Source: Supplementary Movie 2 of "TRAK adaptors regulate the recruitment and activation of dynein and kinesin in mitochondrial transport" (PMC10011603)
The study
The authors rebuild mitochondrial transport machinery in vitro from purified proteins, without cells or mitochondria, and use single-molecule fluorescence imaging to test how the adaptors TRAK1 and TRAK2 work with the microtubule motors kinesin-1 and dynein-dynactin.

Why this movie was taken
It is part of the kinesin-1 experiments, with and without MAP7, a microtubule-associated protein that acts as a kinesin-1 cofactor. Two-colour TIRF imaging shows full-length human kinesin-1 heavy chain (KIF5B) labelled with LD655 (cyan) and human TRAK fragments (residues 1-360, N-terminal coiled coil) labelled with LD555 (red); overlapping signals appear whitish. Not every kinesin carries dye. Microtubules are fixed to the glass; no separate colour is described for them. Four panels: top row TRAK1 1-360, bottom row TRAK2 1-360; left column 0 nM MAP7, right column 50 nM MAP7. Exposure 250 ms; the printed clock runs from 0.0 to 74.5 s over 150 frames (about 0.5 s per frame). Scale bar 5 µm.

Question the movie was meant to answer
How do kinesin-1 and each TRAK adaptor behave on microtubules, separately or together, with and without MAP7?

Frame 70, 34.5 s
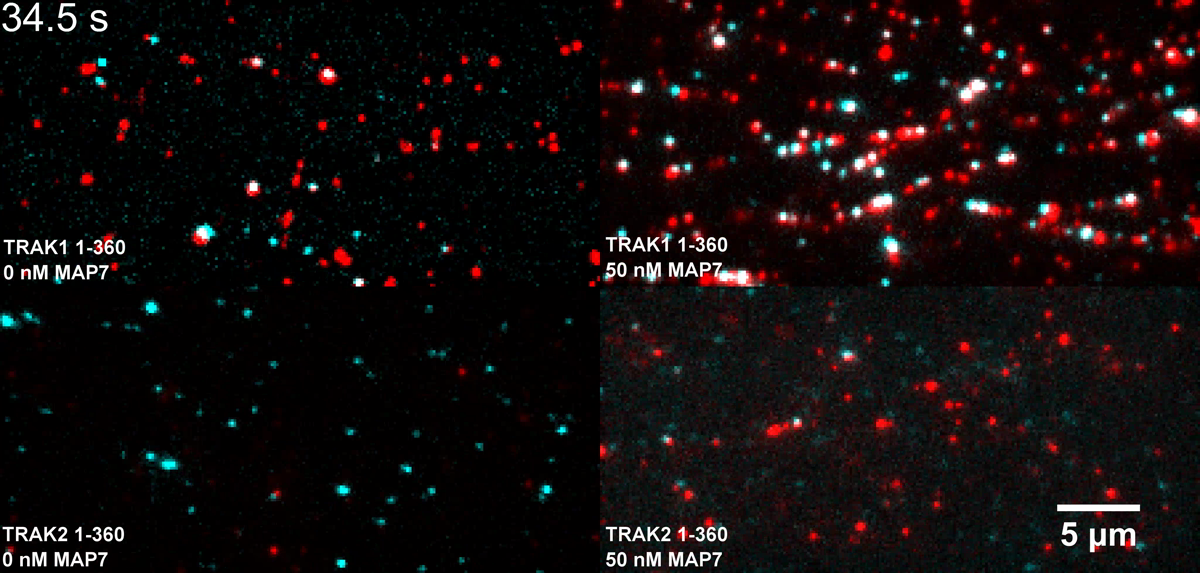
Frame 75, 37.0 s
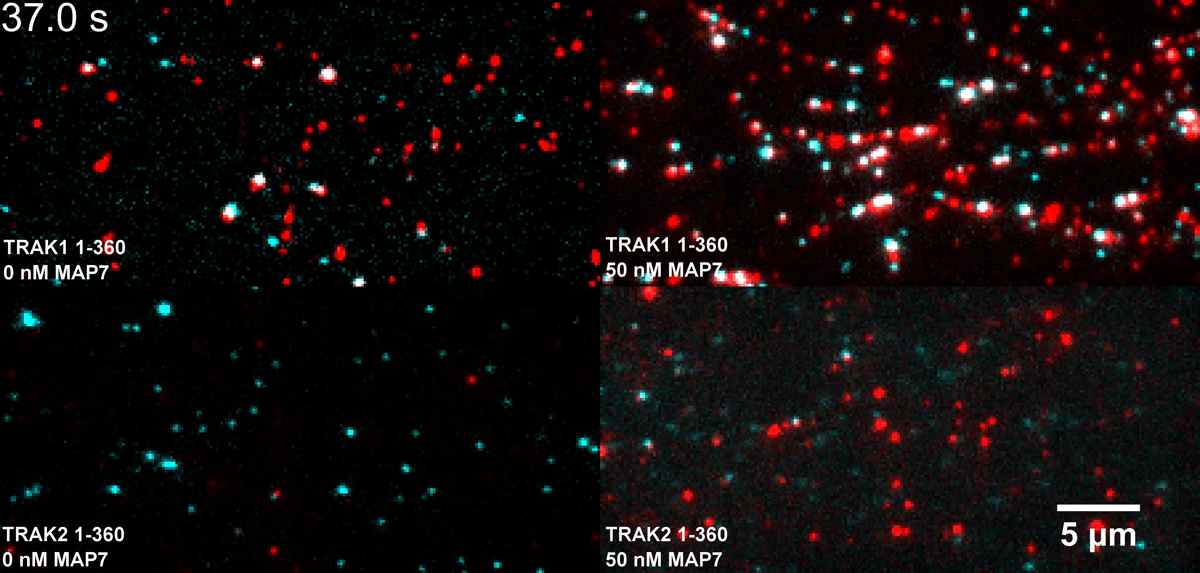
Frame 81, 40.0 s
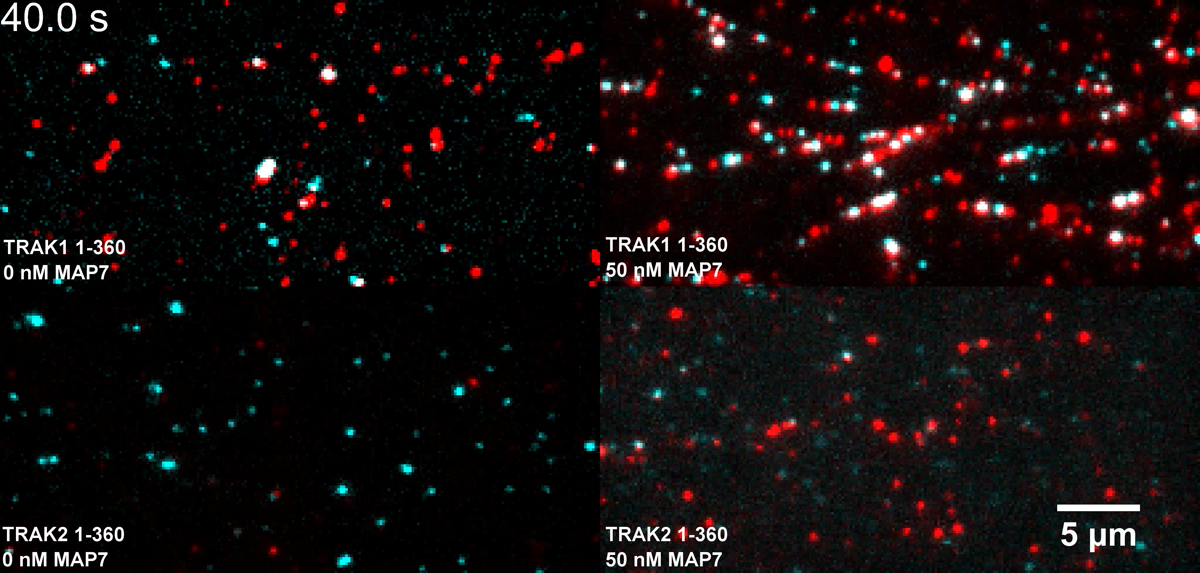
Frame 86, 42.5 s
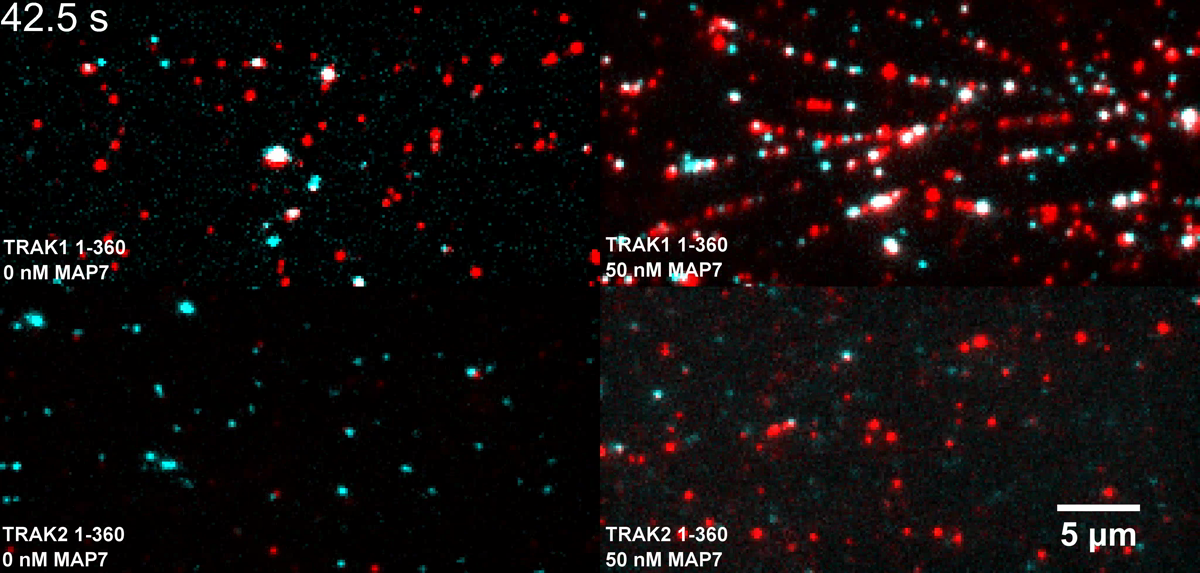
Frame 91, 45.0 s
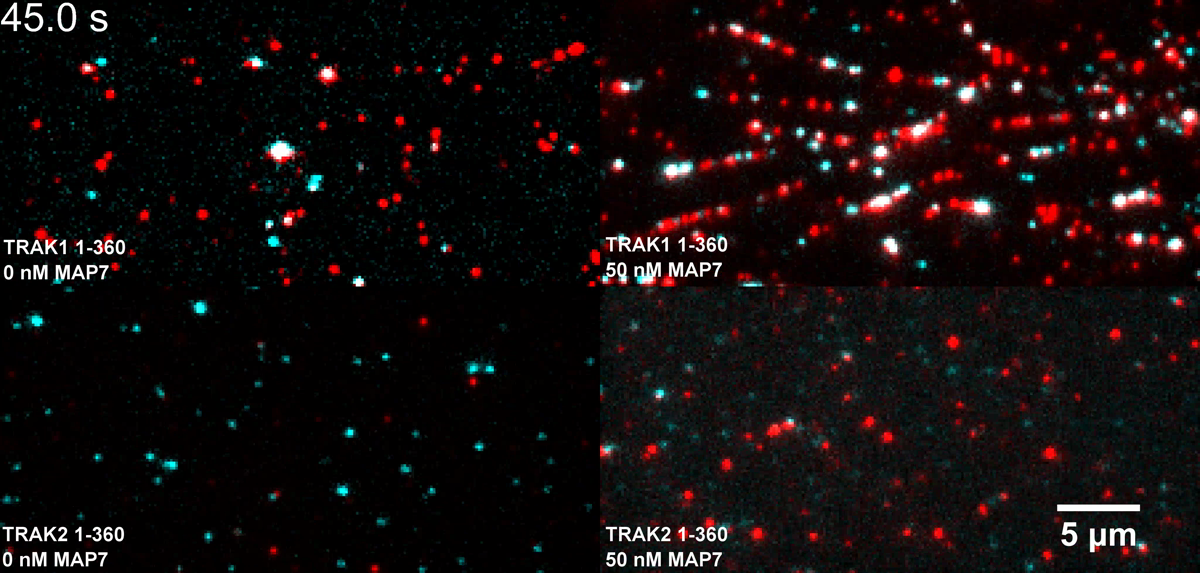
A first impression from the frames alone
A bright kinesin makes an unusually long, slow, steady run with neither MAP7 nor visible TRAK2. Seen: the spot is found progressively farther along one nearly horizontal line from about 34 s to 74.5 s, roughly 11 µm at about 0.3 µm/s, with no clear TRAK2. The notes caught only short pieces of it. Known: full-length kinesin-1 without cargo tends to be autoinhibited and usually makes short runs. Inference: a multi-motor assembly or a partly released motor could trade speed for persistence. It warns that kinesin-only motion here is not one population.

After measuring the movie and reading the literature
Bright kinesin cluster runs far without MAP7
One very bright kinesin spot, probably several motors stuck together, walked over 17 µm in a minute without the helper protein MAP7 and for most of the way without clear TRAK2, which resembles the known long runs of clustered kinesin.

Full-length kinesin-1 without cargo normally folds up and rarely walks. In the TRAK2, no-MAP7 panel one very bright kinesin spot walks a long way. It is 1 of 43 moving tracks; none of the others passes 8.8 µm. It is followed without a gap from frame 29 to 150: 0.42-0.47 µm/s, a 6.5 s pause, then 0.29 µm/s, giving 11.4 µm in the reader's window and 17.3 µm in all. Successive motors and drift are excluded by the kymograph and still neighbours.

Two parts of the reading need correction. The speed is ordinary for this panel, whose moving kinesins have a median mean speed of 0.25 and a moving-phase speed of 0.32 µm/s, so no trade of speed for persistence is shown. It is slow only against the paper's 0.86 µm/s, measured with MAP7. And TRAK2 is not absent throughout. Red is at the level of a clipped control in the first leg, but raised at the pause and clearly raised in frames 88-118, even while cyan dims. Faint TRAK2 probably rode along for part of the path; it did not visibly start the run.

The decisive test, counting motors by bleaching steps, cannot be run because the spot is clipped. The best explanation, about 75%, is a cluster of several kinesins. For it: at least 5.7 times median brightness, 6 of the 7 longest tracks brighter than the median, an intensity-distance correlation of 0.45, and one similar spot in movie 5, with MAP7, that covers 17.8 µm. Against it: bright versus dim movers differ only at p=0.07 in distance and not in speed; a dim spot also runs 5.9 µm; another bright spot simply sits still; the correlation is missing in the TRAK1 panel and in most panels of the other movies. Undyed TRAK2 or a contaminant inside the cluster is not excluded.

The paper already shows TRAK2-dark kinesin runs at 0 MAP7 in Fig. 2b, and about 20% TRAK2 colocalisation in Supplementary Fig. 2b. I found no treatment of brightness or clusters in what I read. Published work shows that bright KIF5A tetramers often travel farther, and did not see oligomers of KIF5B. What remains new is one candidate KIF5B example. Its use is a caution: sort unclipped data by brightness before reading rare MAP7-free runs as single dimers.

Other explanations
1. Several successive motors mislinked: under 3%. One continuous bright line in 122 frames.
2. Single dimer, partly released: about 10%. Brightness argues against; focus, TIRF height and uneven labelling not excluded. A dim spot running 5.9 µm shows that clusters are not required for MAP7-free runs.
3. Driven by TRAK2 that is faint or undyed: about 15-20%, may overlap with the cluster. For: red is raised at the pause and in frames 88-118. Against: the faster first leg (frames 29-53) has control-level red, and the paper finds TRAK2 on about 20% of processive kinesins at 0 MAP7.
4. Cluster built on undyed TRAK2 aggregate or contaminant: about 10%, not excluded, overlaps with the cluster.
5. Stray MAP7: under 5%, untested.
6. Drift or playback artefact: under 1%.

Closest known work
NEAREST: PMC9365671 (opened, passages). Full-length KIF5A spots about 2-fold brighter, read as tetramers, often travel farther; oligomers not observed for KIF5B or KIF5C. Same: brighter cargo-free kinesin-1 goes farther. What is left as new: a candidate KIF5B case, in one spot, brighter, with TRAK2 in the chamber.
PMC7305210 (opened, passages): KIF5B-GFP alone makes sporadic processive runs; coupling several motors raises processivity; TRAK1 complexes run a median 8.1 µm.
PMC8319186 (opened, passages): labelled TRAK2 runs to 38 µm in cell lysate at about 1 µm/s; faster and TRAK2-bound.
PMC10907169 (opened, passages): KIF5A autoinhibition; cites exon-27 mutant oligomers and aggregates; different isoform.
PMC11526910 (listing only): long liposome transport needs many kinesin-1 motors.

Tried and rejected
Bleaching steps: not possible, clipped and fluctuating. Slower because brighter: rejected as unsupported (rho with moving-phase speed +0.30, p=0.051; p=0.82). TRAK2 absent throughout: rejected for frames 88-118, doubtful at the pause. Brightness-distance link elsewhere: absent in movie 6 (rho 0.05), both movie 4 panels (0.07, 0.12), movie 5 TRAK2 1-360 (0.16) and the TRAK1 no-MAP7 panel (0.24, p=0.29); present in movie 5 TRAK2 1-532 (0.70, n=17, includes the analogue). The movie 5 spot has one sampled frame with strong red (228) among background values; a crossing spot or brief contact is undecided. Failed scripts: a check (module), a check (memory, after the main result), a check (cropping, after the track printed). Track identities may swap on crowded microtubules in movies 4 and 6.

